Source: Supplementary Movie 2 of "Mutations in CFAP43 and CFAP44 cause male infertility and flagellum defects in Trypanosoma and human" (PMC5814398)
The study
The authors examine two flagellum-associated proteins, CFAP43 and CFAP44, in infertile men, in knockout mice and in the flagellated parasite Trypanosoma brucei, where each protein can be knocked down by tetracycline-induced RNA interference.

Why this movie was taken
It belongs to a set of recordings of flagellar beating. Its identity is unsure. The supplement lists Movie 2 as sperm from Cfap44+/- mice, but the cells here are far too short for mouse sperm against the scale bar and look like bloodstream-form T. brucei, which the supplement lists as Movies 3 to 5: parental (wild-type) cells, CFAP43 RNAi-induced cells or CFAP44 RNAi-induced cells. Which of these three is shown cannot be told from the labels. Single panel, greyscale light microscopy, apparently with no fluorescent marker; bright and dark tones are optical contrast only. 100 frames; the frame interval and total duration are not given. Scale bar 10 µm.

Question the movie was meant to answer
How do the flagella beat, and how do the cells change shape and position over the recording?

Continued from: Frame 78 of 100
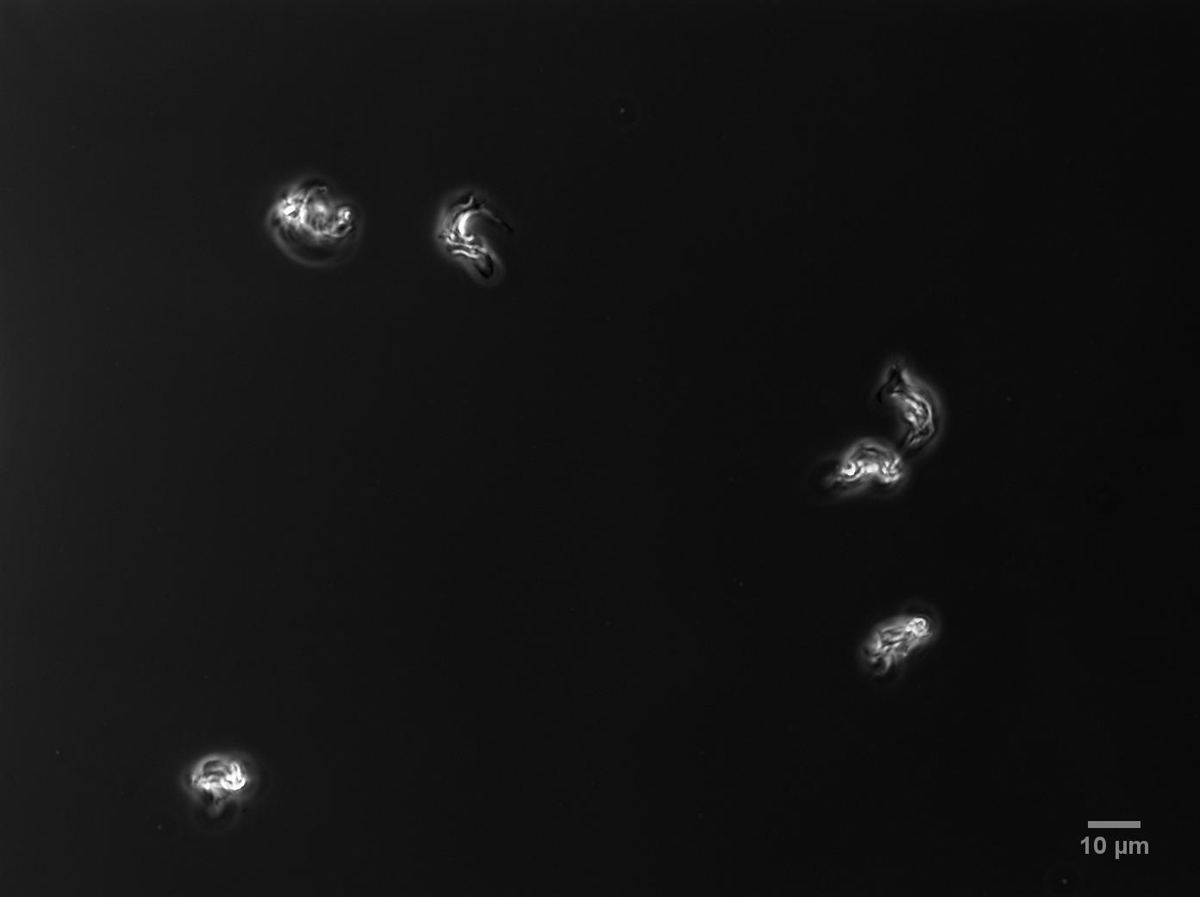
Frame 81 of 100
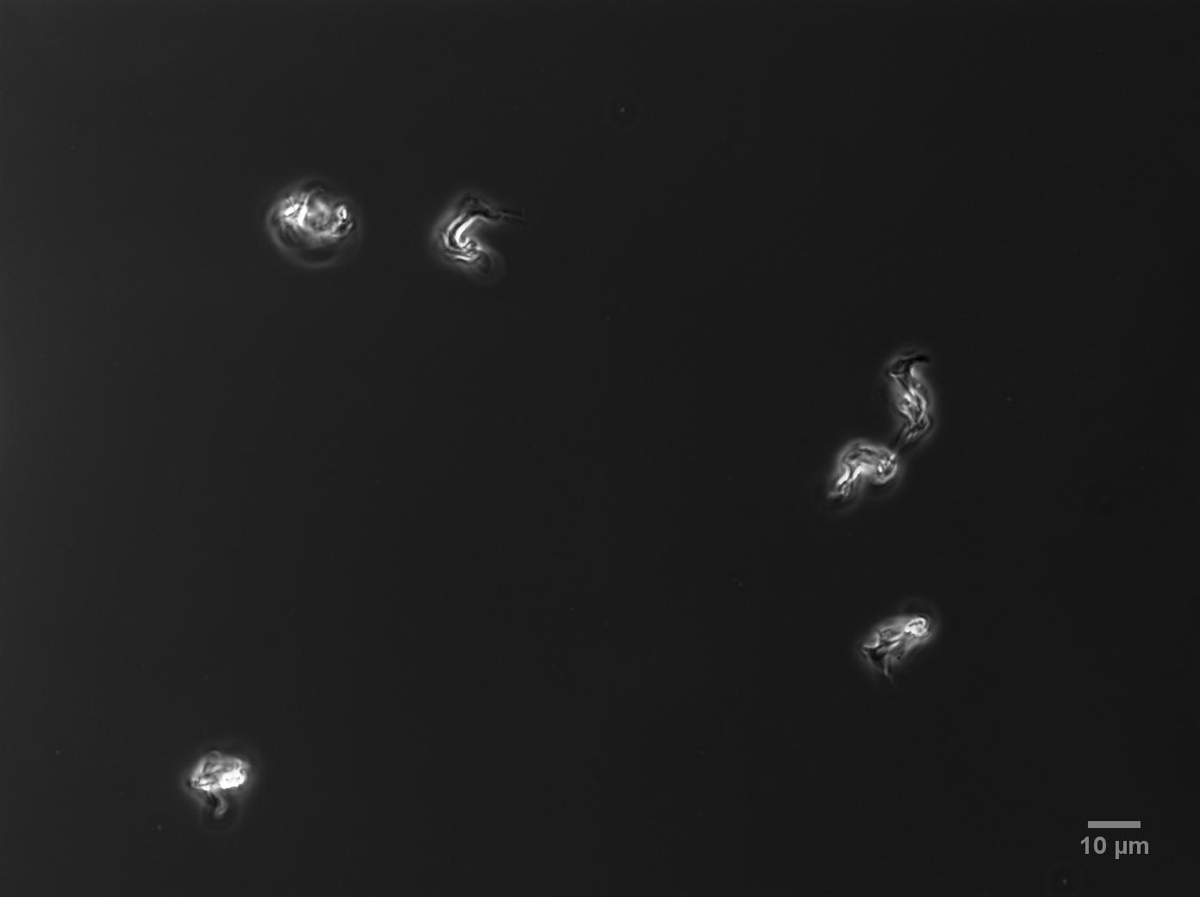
The flagella again move thin ends first, and in the upper joined cell the body may follow. Its blunt, folded tip opens into a fine process at 79, bends to the opposite side at 80 and hooks fully over by 81, while the strong arch behind it relaxes into a narrower S. That order fits a bend entering at the tip and running toward the base, but rolling or unsampled beats could mimic it. Its partner's blurred end stays dim until 80, then reappears sharply as a downward slant, so that end had probably tilted out of focus. The narrow link between them persists.

The elongated cell keeps its deep C while its drooping upper process lifts and extends sideways, further evidence of small distal bends on a longer-lived body curve. The coiled cell mostly closes its gap, and the solitary cell farthest from the pair fills in its arch above a curved process. None travels, leaving tethering and weak propulsion unresolved.

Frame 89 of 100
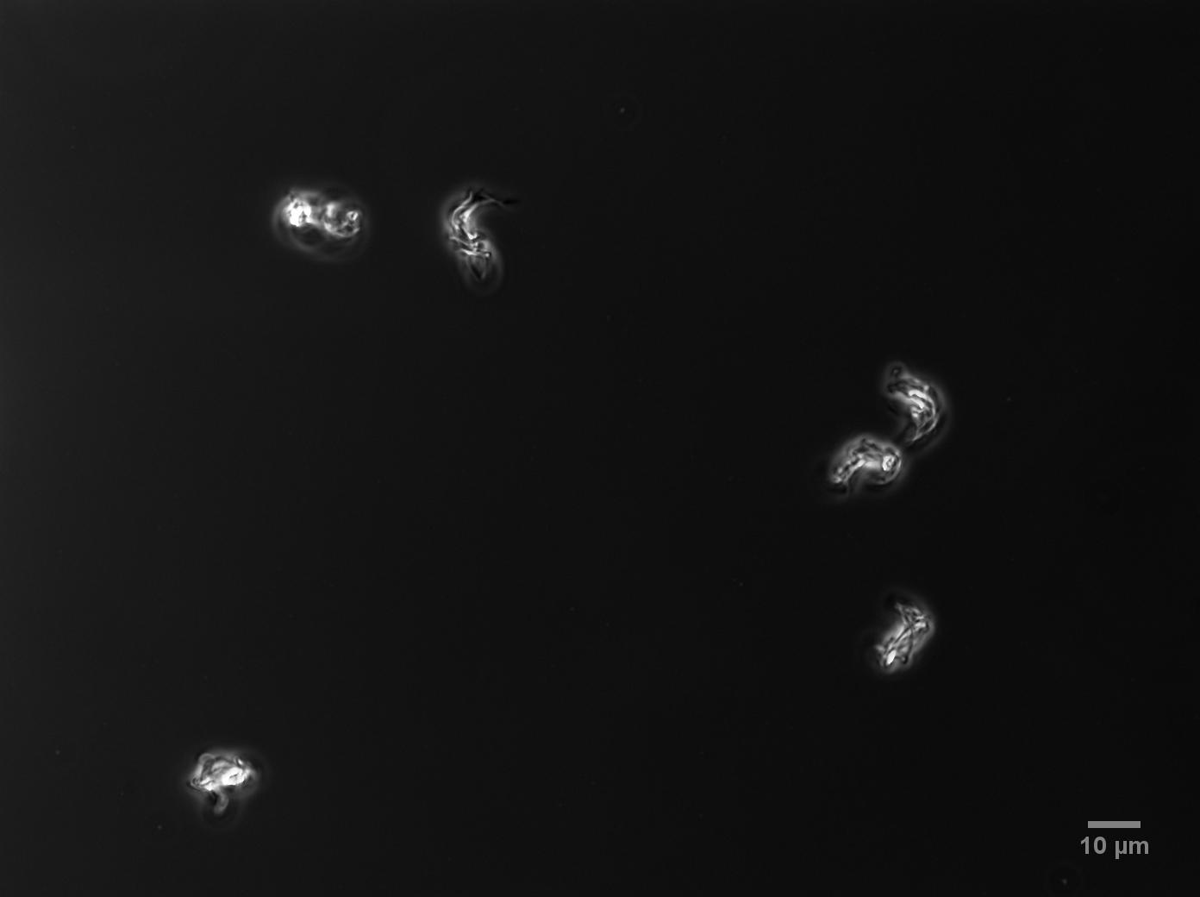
The flagella keep reshaping the cells at different rates along one body. In the elongated cell the deep C held since frame 73 begins to open: the lower limb swings gradually from tucked beneath the body at 84 to almost straight down by 89, while the thin upper end broadens and thins again within a few frames. This supports quick distal bends on a slower body curve, but gives no wave direction.

The solitary cell nearest the pair changes most. Its thick end, which had pointed in line with the body, bends sharply over between 85 and 88, turning the cell into a chevron that still holds at 89, with crossing strands along both limbs. The thick end is therefore flexible too.

The ring-like cell flattens from a round outline into two bright lobes by 88. A curled body tilting edge-on would cross the focal plane twice and look like this, but two bunched bodies in one undivided mass would as well.

The upper joined cell straightens its hooked tip by 84, then bends its S into a single arch by 89, while its partner's end extends and retracts. They remain together. The compact cell keeps its posture while its arm bends. None travels.

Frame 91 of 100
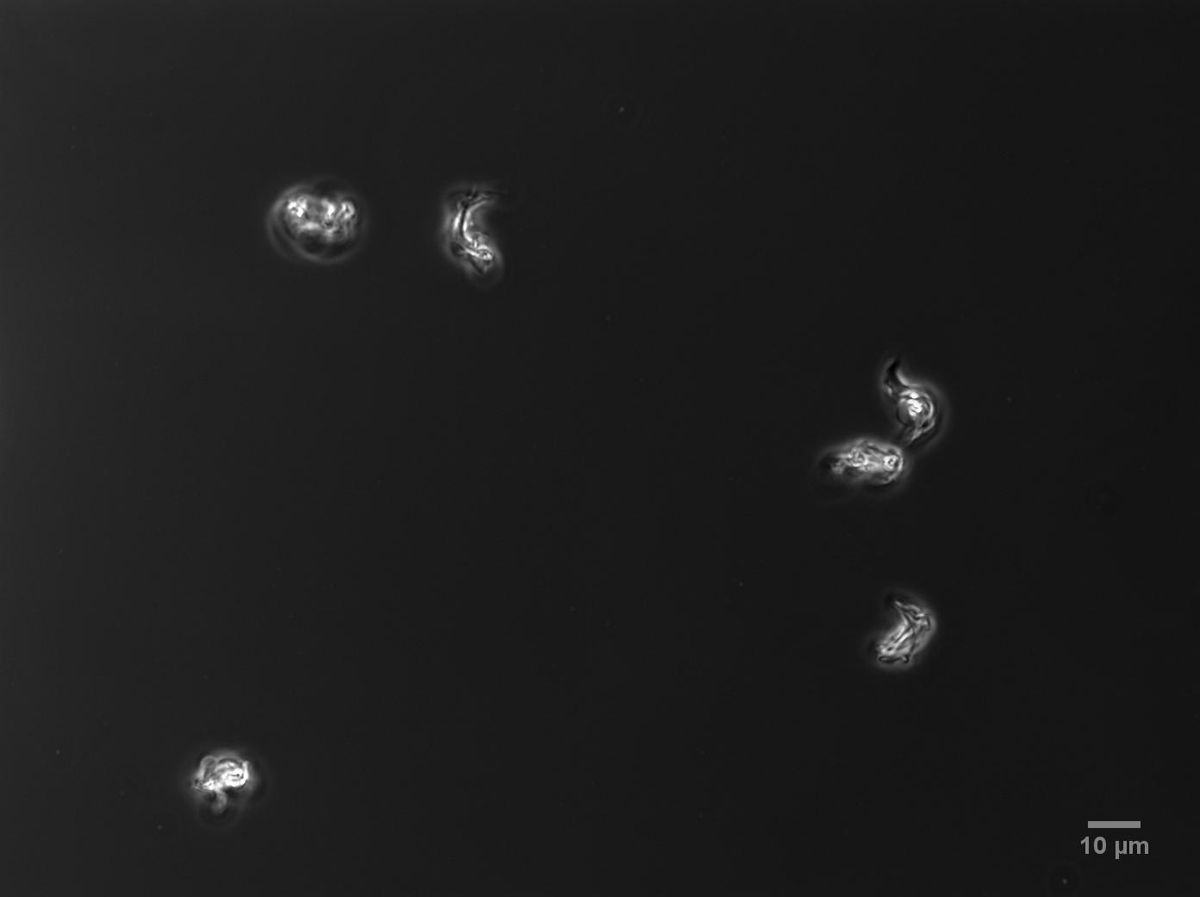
The flagella undo several of the last bends within two frames. In the upper joined cell, a tapered tip emerges at 90 and by 91 curves up and away, turning the single arch back into an S while the body behind it bunches up, perhaps partly end-on. Its partner opens its arch into a nearly straight body, with a faint, defocused end pointing sideways and, at 90, a short curved process beside it. Both change together here, but one coincidence is weak evidence that force passes through their link, which persists.

The elongated cell straightens almost fully at 90 as its outstretched upper end shortens and its lower limb hangs down, then that limb slants back toward a C by 91. Upper end before lower limb would fit tip-to-base travel, though the fading tip may simply have tilted out of focus.

The ring-like cell regains a round outline as its two lobes merge into nested arcs, so the lobes did not mark a split into two cells. The solitary cell nearest the pair holds its chevron, the compact cell changes little, and none travels.

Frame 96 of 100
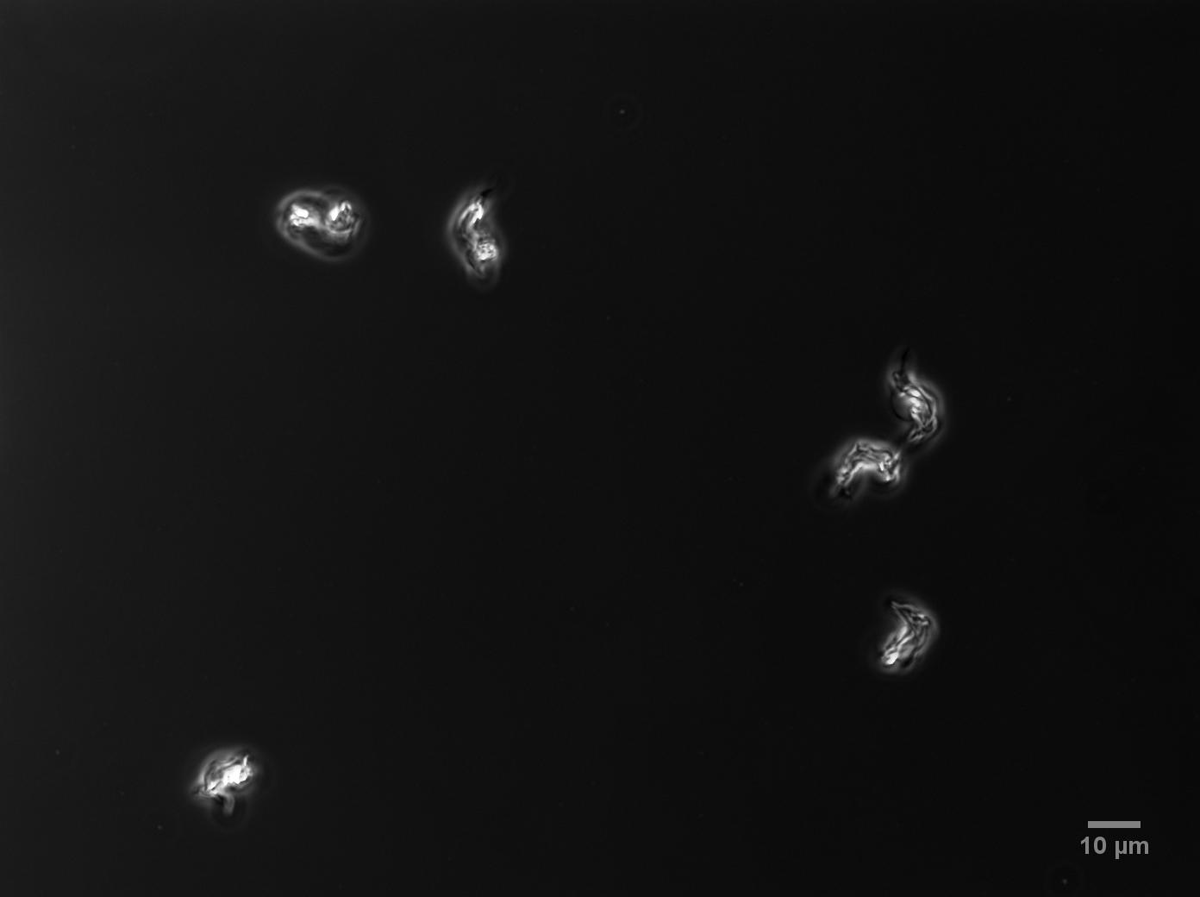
The flagella are again bending the cells at different rates. In the elongated cell, the thin upper end swings steadily from pointing sideways at 92 to slanting upward by 96, opening the C into a shallow arch while the lower limb largely holds. At 92 a second, shorter process stands beside it, so two tips probably share this end. A swing spread over four frames is slow beside this end's earlier flicks, so the same end shows both quick and gradual bending. With little response from the lower limb, it adds no support for tip-to-base travel.

The upper joined cell keeps its S as its bunched body spreads back into focus, probably by rolling. Its partner stays nearly straight until about 95, then arches with its end slanting down by 96. One changing while the other holds weakens the hint that force passes through their persistent link.

The ring-like cell flattens into two lobes again, as at 88, so it alternates between two appearances, as a tilting or flexing curled mass would. The compact cell lengthens slightly above its arm, and the solitary cell nearest the pair holds its chevron. None travels.

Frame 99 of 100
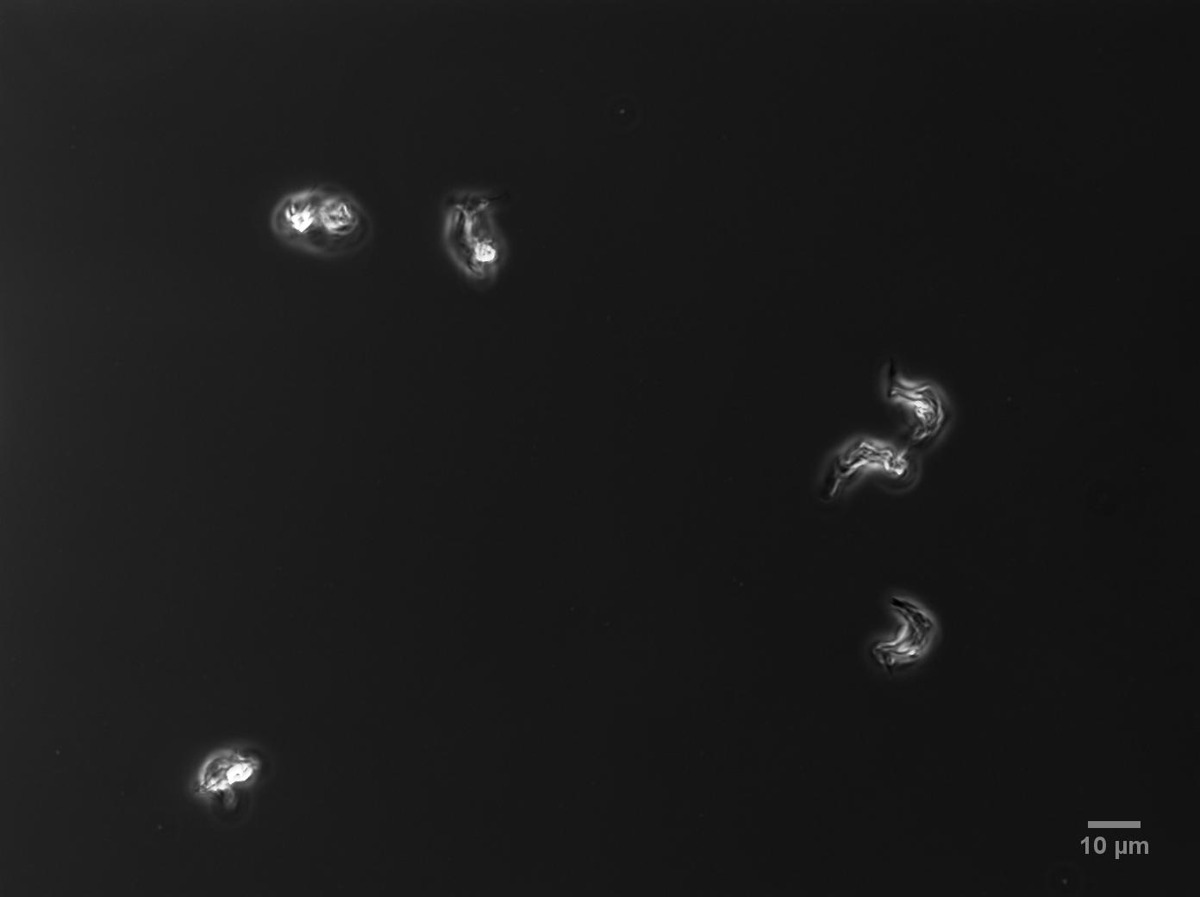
The flagella are still bending the cells in place. In the upper joined cell, the body bends while the tip keeps its direction: between 96 and 99 the part behind the tip swings out until the S becomes a deep C, with the fine tip kinked sharply upward. The body changing behind a steady tip offers no support for tip-to-base travel. Its partner lengthens its slanting end outward by 98 and turns it down again by 99, while their link persists.

The solitary cell nearest the pair, a chevron in recent frames, rounds into a C as its lower end, bunched until 97, extends outward and forks at 98 and 99. Its thick end stays bent as before, so only one limb had paused, and it was not paralysed. The elongated cell narrows at 97, arches again at 98, then throws a fine process sideways from a broadened upper end. The ring-like cell keeps its two lobes. None travels: these axonemes clearly generate force, but these frames cannot separate tethering from weak propulsion.

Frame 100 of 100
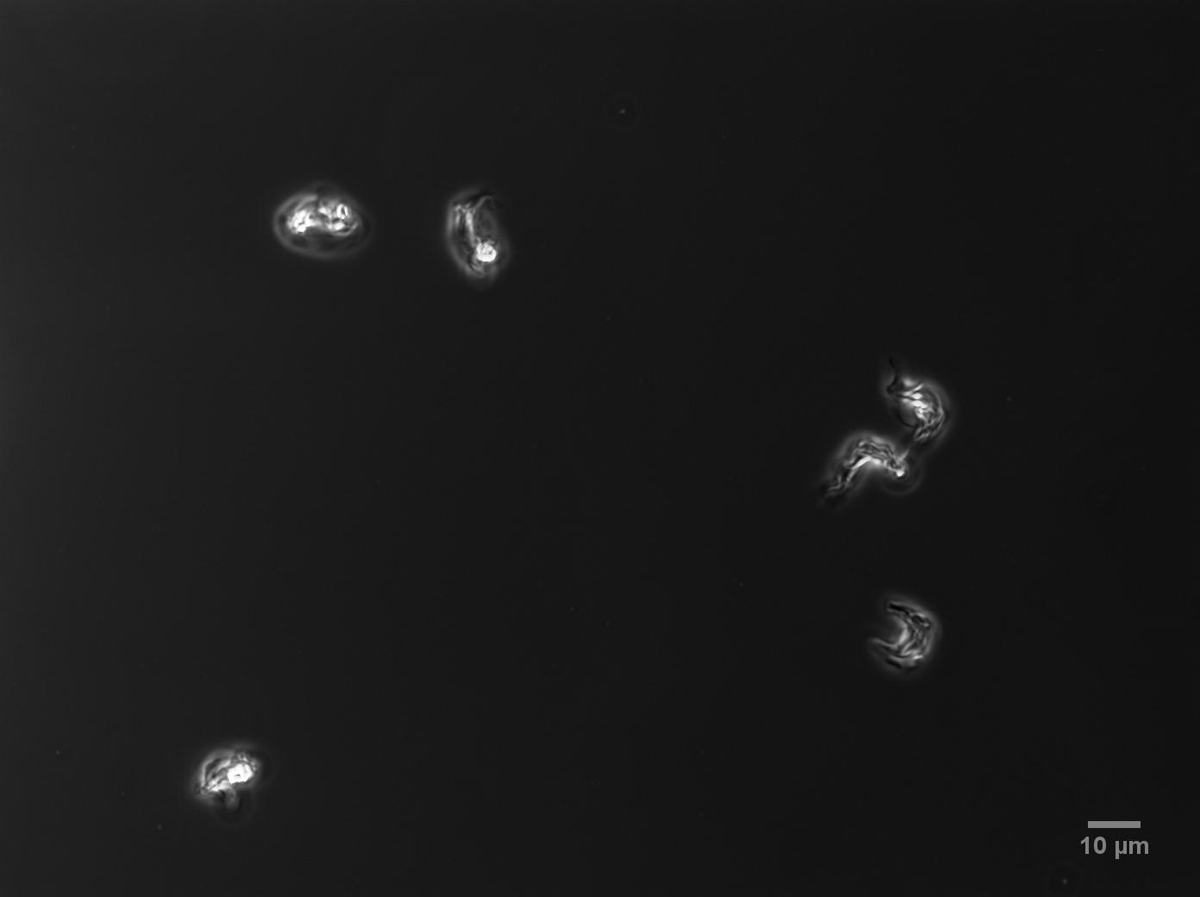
The flagella are still bending in the last frame, and the thin ends again change most. The elongated cell's sideways process is shorter one frame later: a hooked line remains at the narrowed upper end, while the bright lower end stays put, so the flagellar tip has probably folded back or swung out of focus. In the ring-like cell, an arched band now joins the two lobes, so they belong to one connected mass, whether one curled body or several undivided ones. The solitary cell nearest the pair tightens its C, and its lower end now shows a fine point directed outward apart from the thicker band below it. The joined cells keep their link and change little beyond the lower one's end reaching slightly further out.

Over the recording, every cell has stayed within about half a body length of where it began. These axonemes bend actively but irregularly, and most bodies show more than one thin end. Cells that carry several flagella beating out of step would swim poorly, so unfinished division could add to a defective beat or tethering in keeping them here. Wave direction cannot be established.

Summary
These cells are probably bloodstream-form *Trypanosoma brucei*, in which dyneins bend a flagellum attached along the body, so each stroke deforms the whole cell. All six bodies change posture, so their motors generate force, and thin ends bend more often than thick bodies. Most bodies show more than one thin end: both joined cells (28–30), the lone arched cell (5, 24, 41), the ring-like cell (17, 22, 39), the elongated cell (92), and the compact cell, with a fine thread beneath it and a thick arm (34–39). Several therefore probably carry two or more flagella, as in dividing cells or cells that failed to divide. The elongated cell straightens by 69, holds a deep C from 73 to about 84, and straightens again at 90. The ring-like cell opens at 35, recurls, and shows two lobes at 88 and 96–100. The solitary cell near the pair bends into a chevron by 88 and a C by 99. A narrow link joins the pair throughout. From first frame to last, each cell shifts only about 3–6 µm.

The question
Shape and position changes are clear; the beat is not resolved. Bends sometimes reach the tip before the body (69–73, 79–81), as in tip-to-base waves, but 96–99 shows the body bending behind a steady tip, and forked ends mean two flagella may be mixed. Without a frame interval there is no beat frequency or speed.

The companion recordings narrow the identity. The files do not follow the listed order: the first shows slim trypanosomes that change their whole outline between frames and move about 5 µm in 20 frames, so it is probably the parental line. This file and the third show bulkier cells that move about 1 to 2 µm in 20 frames, and the fourth and fifth show sperm. This is therefore probably an RNAi-induced line, CFAP43 if the files keep their relative order. Published summaries of this work report growth defects and abnormal beating after either knockdown (PMC6398242). If frame intervals match, the sluggish, stationary bending fits that; I am moderately confident.

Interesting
1. The joined pair never separates, and each member shows two thin ends. Bloodstream cells can begin a new cycle while still bridged posterior to posterior, giving four-flagellum doublets (PMC4159584). In bloodstream cells lacking the beat regulator trypanin, clusters joined at their posterior tips precede larger multi-flagellated masses (PMC1579245). A weak beat here may similarly fail to finish division. I am moderately confident in the extra flagella, less in the cause, since dynein mutants with almost no propulsion can grow (PMC6002391). Counting flagella, nuclei and kinetoplasts in parental and induced cells would test it.

2. A fine arc bows repeatedly from the inner side of the upper joined cell (13, 33, 59), changing independently of its tip. It may be a new flagellum partly free of the body, or a detached stretch of flagellum or body edge. My confidence is low to moderate. Labelling the flagellum and its attachment zone would distinguish these.

3. All the cells drift the same way by about 1.5–4 µm in one direction, while fixed background specks do not move. At right angles, though, cells on opposite sides of the field drift in opposite senses, so a uniform flow does not explain it. Weak propulsion, loose attachment or uneven flow could. My confidence is low. Tracking suspended beads beside the cells would test it.

